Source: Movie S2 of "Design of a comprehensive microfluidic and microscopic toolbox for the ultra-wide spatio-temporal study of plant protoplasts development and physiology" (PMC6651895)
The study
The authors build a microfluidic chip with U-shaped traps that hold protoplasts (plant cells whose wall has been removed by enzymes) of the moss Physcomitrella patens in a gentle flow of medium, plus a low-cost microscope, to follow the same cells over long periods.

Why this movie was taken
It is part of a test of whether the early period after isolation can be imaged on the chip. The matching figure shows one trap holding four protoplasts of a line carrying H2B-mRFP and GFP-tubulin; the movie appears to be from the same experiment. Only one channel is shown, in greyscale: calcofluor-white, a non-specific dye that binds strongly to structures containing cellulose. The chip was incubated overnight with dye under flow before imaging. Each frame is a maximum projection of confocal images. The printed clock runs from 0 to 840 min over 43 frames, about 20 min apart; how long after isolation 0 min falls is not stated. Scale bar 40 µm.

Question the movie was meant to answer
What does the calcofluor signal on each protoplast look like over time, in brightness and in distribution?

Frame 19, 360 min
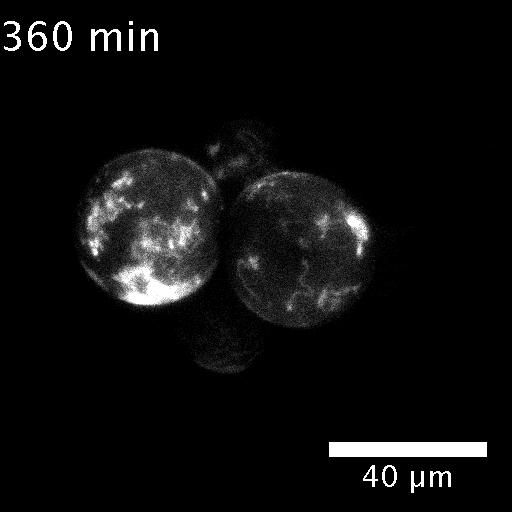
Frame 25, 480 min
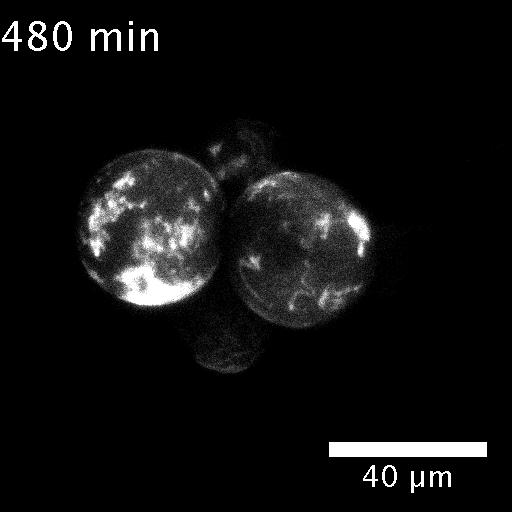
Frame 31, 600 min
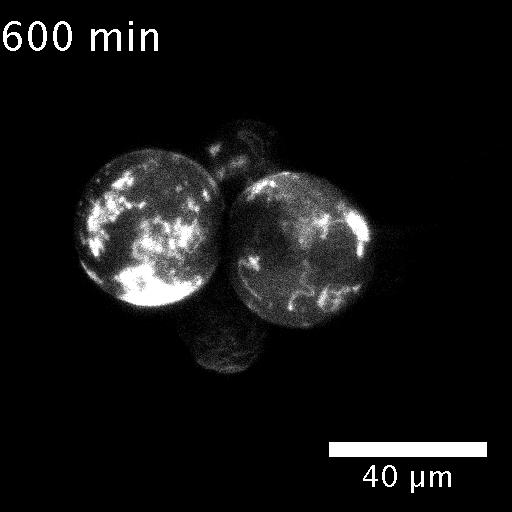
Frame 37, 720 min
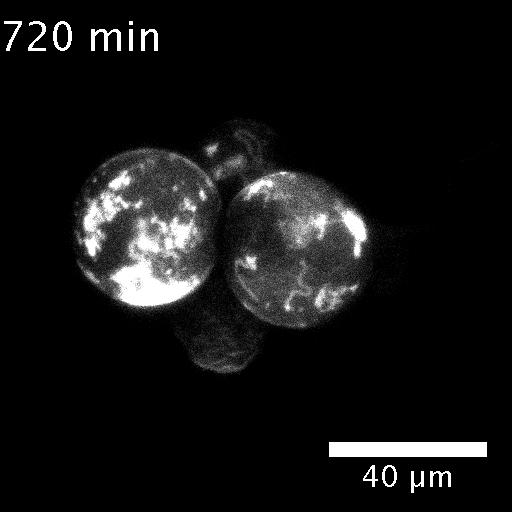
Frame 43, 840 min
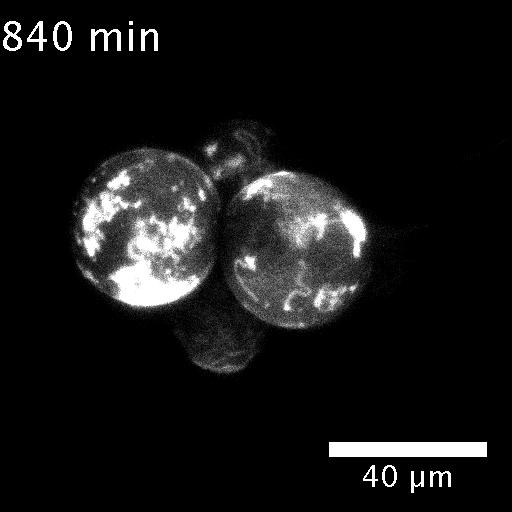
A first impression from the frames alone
A calcofluor band appears as the nucleus divides and keeps strengthening. Seen: mid-cell signal is flat until about 400 min, rises from about 420 min, forms a bowed band by 480 min and stays in place to 840 min. The companion movie (matched through shared drift, as noted earlier) puts the spindle and phragmoplast at that time and place. Known: cell plates contain callose and later cellulose, and calcofluor can stain both. Inferred: this is the first division wall of a regenerating protoplast, detected within tens of minutes of plate formation while the outer wall is still patchy. The dye would have to reach an internal plate, perhaps by endocytosis, through vesicles or once the plate fuses with the surface, so the early onset is itself informative. Surface wall above the division site remains possible.

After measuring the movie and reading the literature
New wall dye signal follows cell division machinery
In the one moss cell seen dividing while it rebuilt its wall, a band of cellulose-dye signal appeared 20 to 40 minutes after the microtubule structure that builds the dividing wall, spread in the same direction and stayed; it probably marks the first dividing wall or its join with the cell surface, which flattened images cannot tell apart.

A plant cell finishes division by building a cell plate, a new wall laid down by an outward-moving microtubule structure, the phragmoplast. Is the calcofluor band in the right-hand protoplast this wall? The deciding test, a view through depth, cannot be run: only projections were published. One protoplast of one was seen dividing.

The band is real. Against each pixel's earlier trend, a mid-cell stripe is at zero to 400 min, marginal at 420, clear at 440 and 27 grey levels up by 520 min (baseline SD about 1). It strengthens to the end. The area was rising slowly before, so 'flat' is inexact.

The companion movie supplies the division clock. Its stage drift fits at one offset (r=0.990; runner-up 0.639), putting metaphase at 400 min and the first phragmoplast at 420. Overlaid, calcofluor gains 20.6 grey levels where the phragmoplast passed and -1.8 elsewhere, and turning the map by 90 degrees or more removes most of this. Alignment errors of 10 pixels do not. The same contrast is absent in time windows before and after division. Onset follows passage by one to two frames, and the lower arm fills in behind the departing phragmoplast. 

It is not bleed-through: the spindle leaves no mark and the signal outlasts the tubulin. It is not global: protoplast 1 has no upward break, although its own division state is unknown.

Some measurements count against a fully stained plate. The left-middle of the swept area barely gains (2.0), 21% of swept pixels show no onset, and the stripe's ends rise before its centre. The timing order is weak at half-rise. The signal could therefore be a rim, where the plate meets the surface. I hold that it belongs to the division (about 93%) and, less firmly, that it includes the plate itself (about 62%). Which polymer is stained and how dye gets in are untested. A tilted plate meeting the surface on one side early would fit, as inference.

The paper shows division (Fig. 4b) and wall regrowth (Fig. 4c) on separate clocks and plots only protoplast 1 (Fig. 4d); the passages read do not join them. Its Additional file 1 could not be opened. Callose is known in plates of dividing moss protoplasts. The nearest live result, in moss filaments, found external aniline blue staining only fully expanded plates. What is left as new is narrow: in one regenerating cell, calcofluor rises while the phragmoplast is still moving. The original z-stack would settle whether this is plate or rim.

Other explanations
1. Wall only at the plate's junction with the mother-cell surface, or on the outer surface over the division site: about 31%. For: C-shape with unstained middle, ends rising before centre, brightest gain beside an older surface spot, no depth information. Against: the first excess is a stripe across the cell rather than growth from old patches. May coexist with plate staining.
2. General wall growth coinciding by chance with division: about 3%. Against: rotation and sliding-window controls, though neighbouring pixels are not independent and n = 1.
3. Plastid or nuclear movement unmasking signal from the far side: about 3%. Against: additive rise that lasts 400 min. No transmitted-light movie to test it.
4. Tubulin or histone bleed-through, focus, laser or display change: about 1%. Against: no mark under the bright spindle, growth after tubulin leaves, and no upward break in protoplast 1 (slope 2.74 to 1.95) or the two small cells. Protoplast 1 is only a partial control: its division state is not known.

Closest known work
Nearest: PMC7987345 (SABRE in moss; opened by passages). Same: an external glucan dye (aniline blue) follows plate maturation in live dividing P. patens cells. Differs: callose dye and established plants; there only fully expanded plates stained, here calcofluor rises while the phragmoplast is still moving.
PMC4781868 (opened by passages): anti-callose labels cell plates in dividing regenerating P. patens protoplasts. Same cell type and structure; antibody labelling, no matched phragmoplast time course.
PMC8825336 (opened by passages): in Arabidopsis roots live callose stain accumulates from the centre in the zone behind the plate's leading edge; cites cellulose synthesis at the plate.
PMC6508514 (opened by passages): calcofluor on regenerating Arabidopsis protoplasts; surface network, no division plate in the passages read.
PMC4171706 (opened by passages): calcofluor on established moss plates, FM4-64 on live ones.
Left as new: the calcofluor-phragmoplast timing in one regenerating moss protoplast.

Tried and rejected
Drift from protoplast 1 alone was held near zero by its saturated pattern and gave a weaker match (one nucleus 0.837, both 0.848, still best at frame 19); replaced by whole-cluster drift. Breakpoint fits gave 18.5-24 in the band and dark flank because later curves saturate; not used for onset. Bleed-through rejected. Placing the swept shape on protoplast 1 gave -8.9 versus -11.3, a weak control because its bright area is masked. A center-first start at 420 min (up to 5.5 grey levels) was not upheld by normalised rise times, which put the ends earlier. Half-amplitude timing weakens the order (rho 0.23 overall, 0.54 in a narrow amplitude range; 25% timing 0.44 and 0.72).

